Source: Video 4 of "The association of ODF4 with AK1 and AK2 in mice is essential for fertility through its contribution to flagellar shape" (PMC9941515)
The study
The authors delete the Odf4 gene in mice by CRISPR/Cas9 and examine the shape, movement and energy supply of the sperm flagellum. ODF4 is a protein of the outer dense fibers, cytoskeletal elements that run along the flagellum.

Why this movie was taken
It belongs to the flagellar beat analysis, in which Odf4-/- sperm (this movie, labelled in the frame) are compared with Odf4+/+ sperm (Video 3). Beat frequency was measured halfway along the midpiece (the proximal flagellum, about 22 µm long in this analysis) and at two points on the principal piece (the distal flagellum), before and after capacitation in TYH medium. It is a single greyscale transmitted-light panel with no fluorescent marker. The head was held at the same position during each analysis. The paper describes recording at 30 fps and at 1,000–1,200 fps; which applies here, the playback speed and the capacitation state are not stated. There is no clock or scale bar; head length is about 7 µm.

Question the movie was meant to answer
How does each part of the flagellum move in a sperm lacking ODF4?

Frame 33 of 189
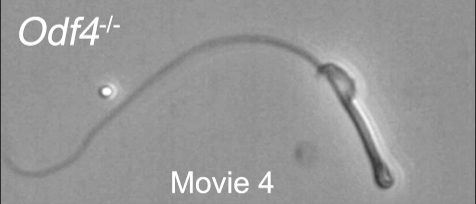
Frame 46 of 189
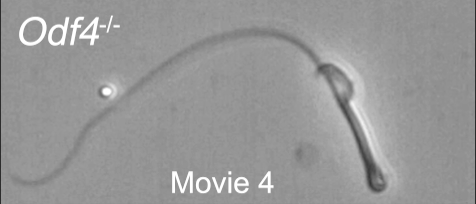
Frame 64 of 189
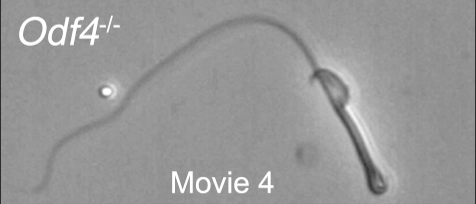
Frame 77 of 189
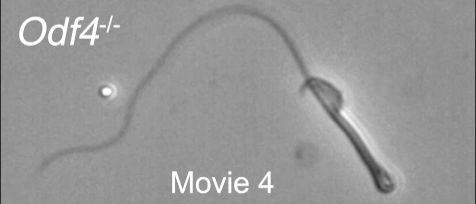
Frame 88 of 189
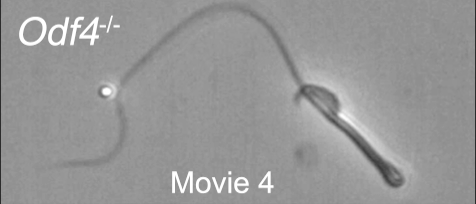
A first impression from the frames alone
Extra bends appear partway along the tail between two bends that began as neighbours, so the distal half passes more bends than the head end supplies. Seen: at frame 1 the free tail carries the arch and one opposite distal bend. An arch-sense kink appears between them (about frames 33-64), then an opposite bend (64-88), then another arch-sense corner (86-105), then another opposite bend (98-143). The arch, next to the head from the start, has still not run out at frame 188. The two extra arch-sense bends follow each other by roughly 35-40 frames, whereas the hairpin needs about 90 frames for half a swing. Inference: bends are being created mid-tail, not only relayed from the base. This could be local dynein switching at a faster rhythm, compressive buckling of a flexible distal tail, or disturbance by the particle. It matters because frequency measured at a distal point would then differ from proximal frequency without any difference in basal drive.

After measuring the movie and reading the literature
Extra bends arise partway along sperm tails
In one mouse sperm lacking ODF4, and in the one normal sperm filmed beside it, bends appear partway along the tail that did not travel there from the base, so the mutation and a nearby particle are not needed to explain them, but what makes them is untested.

What could not be tested comes first: whether the pattern holds over several beats or in more cells, and what makes the bends. There is one cell per genotype, each filmed for less than one full swing of its base.

A sperm tail is usually pictured as a relay, with bends starting at the base and running to the tip. In this Odf4-/- cell one broad arch moves slowly down the free tail during a single basal swing, while smaller bends appear beyond it and leave by the tip first. I traced every distinct image and mapped curvature. Points near the base reverse curvature once; points at 270-350 px reverse five times. The first reader's observation is therefore real, and the measured spacing of arch-sense bends is 34 frames.

Were the bends born there? Four distal bands look detached at an ordinary threshold. At zero threshold, two of four, both bending opposite to the arch, are still islands, starting at frames 29 and 88. These did not travel from the base as opposite curvature. The other two, the arch-sense bends that the first reader stressed, join the main arch, and may be pieces of it pinched off by the opposite bends. Timing also shifts with threshold.

The normal sperm in Movie 3, with no particle, has two such islands, starting at frames 76 and 81; the first becomes the main reverse wave, so one is clearly extra. Two other control bands that looked detached trace to a band already present in the first image. Reversals rise from zero or one over most of the tail to four or five near the tip. ODF4 loss is thus not necessary. Nor is contact with the particle: both mutant islands begin at 23 and 13 px from it, before the tail comes within 9 px at frame 91. The second island grows during the later close passage, so the particle may have shaped it. Long dwells also occur in the control.

Active switching and passive buckling remain undecided.

The paper reports the possible consequence, faster distal than proximal beating, in Fig. 6, although wild-type PP-2 and PP-3 are equal. Figs 2, 6, 8, Fig. S10 and the passages read do not show where bends begin. The nearest opened paper found multi-frequency beating with an apparent secondary wave in 13 of 34 stimulated, adhered human sperm. What is left as new is only the mid-tail start mapped in two mouse cells. It is a modest caution about scoring frequency at a distal point.

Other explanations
1. Particle contact. For: frames 91-171 the tail lies 0.5-8.7 px from the particle centre apart from 10.0 px at frame 150; at frames 102-126 it moves only 0.2-1.7 px per image there; a dwell of about 24 images is at the 99-100th percentile for this movie. The frame-88/98 opposite bend grows mainly during this contact. Against: both zero-threshold islands start before it (frame 29 at 23 px; frame 88 at 13 px from the centre, with the bend 46 px headward of the nearest point); dwells of 22-27 images occur in Movie 3 without a particle. As sole cause about 8%; as shaper of the late bends about 35%.
2. Passive buckling of a flexible distal tail: fits both genotypes; no force or stiffness data. About 30% as mechanism.
3. ODF4 loss as the cause: seen in 1 of 1 control cell, so about 5%. A quantitative effect is untestable with one cell each.
4. Tracing artefact or out-of-plane motion: bends visible by eye and peaks about 8-12 times noise; tip tracing is noisier and z-motion cannot be measured. About 5%.
5. Relay from the base: for the 2 arch-sense bands, 40%, since they join the arch at threshold 0; for the 2 opposite islands under 10%.

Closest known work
Nearest: PMC4448887 (opened, checks, passages and part of discussion): head-adhered human sperm; after 4-aminopyridine 13 of 34 cells beat with multiple frequencies, with an 'apparent secondary wave' in a still and curvature kymographs. Same: held sperm, secondary bends, more than one frequency. Left as new: mapping, in one mouse cell per genotype, of bends that begin partway along the tail.
PMC5680276 (opened, a check, passages): tethered human sperm; fundamental plus second harmonic travelling down the tail. Differs: here extra reversals are only distal.
PMC8159377 (opened, a check, passages): tethered mouse sperm, periodic beat about 7.2 Hz, energy kymographs; no mid-tail birth in the passages read.
PMC10063217 (opened, a check, passages): model; proximal-distal stiffness ratio inversely related to wavenumber. Mechanism lead only.
PMC11971395 (not opened, abstract only): proximal-distal axoneme asymmetry and beat frequency in trypanosomatids.

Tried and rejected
Needed tests. Run: kymograph, threshold and smoothing sweep, zero-threshold islands, particle clearance, dwell compared with a particle-free movie, wild-type control. Came out against: zero-threshold test for the 2 arch-sense bands, and for the control's frame-3 and frame-25 bands, which I had earlier counted as detached. Not possible: several beats per cell, more cells, a second traced mutant, stiffness or buckling model, Hz calibration (playback and capture rate unstated), z-motion.
Rejected: ODF4 loss as necessary cause; particle as sole trigger; splicing. Early traces failed where the tail looped and were fixed with hand-placed waypoints; tip and neck seeds were hand-placed throughout. Control curvature below about s=80 is disturbed by the head and label and was not used. Movies 2 and 6 not testable.

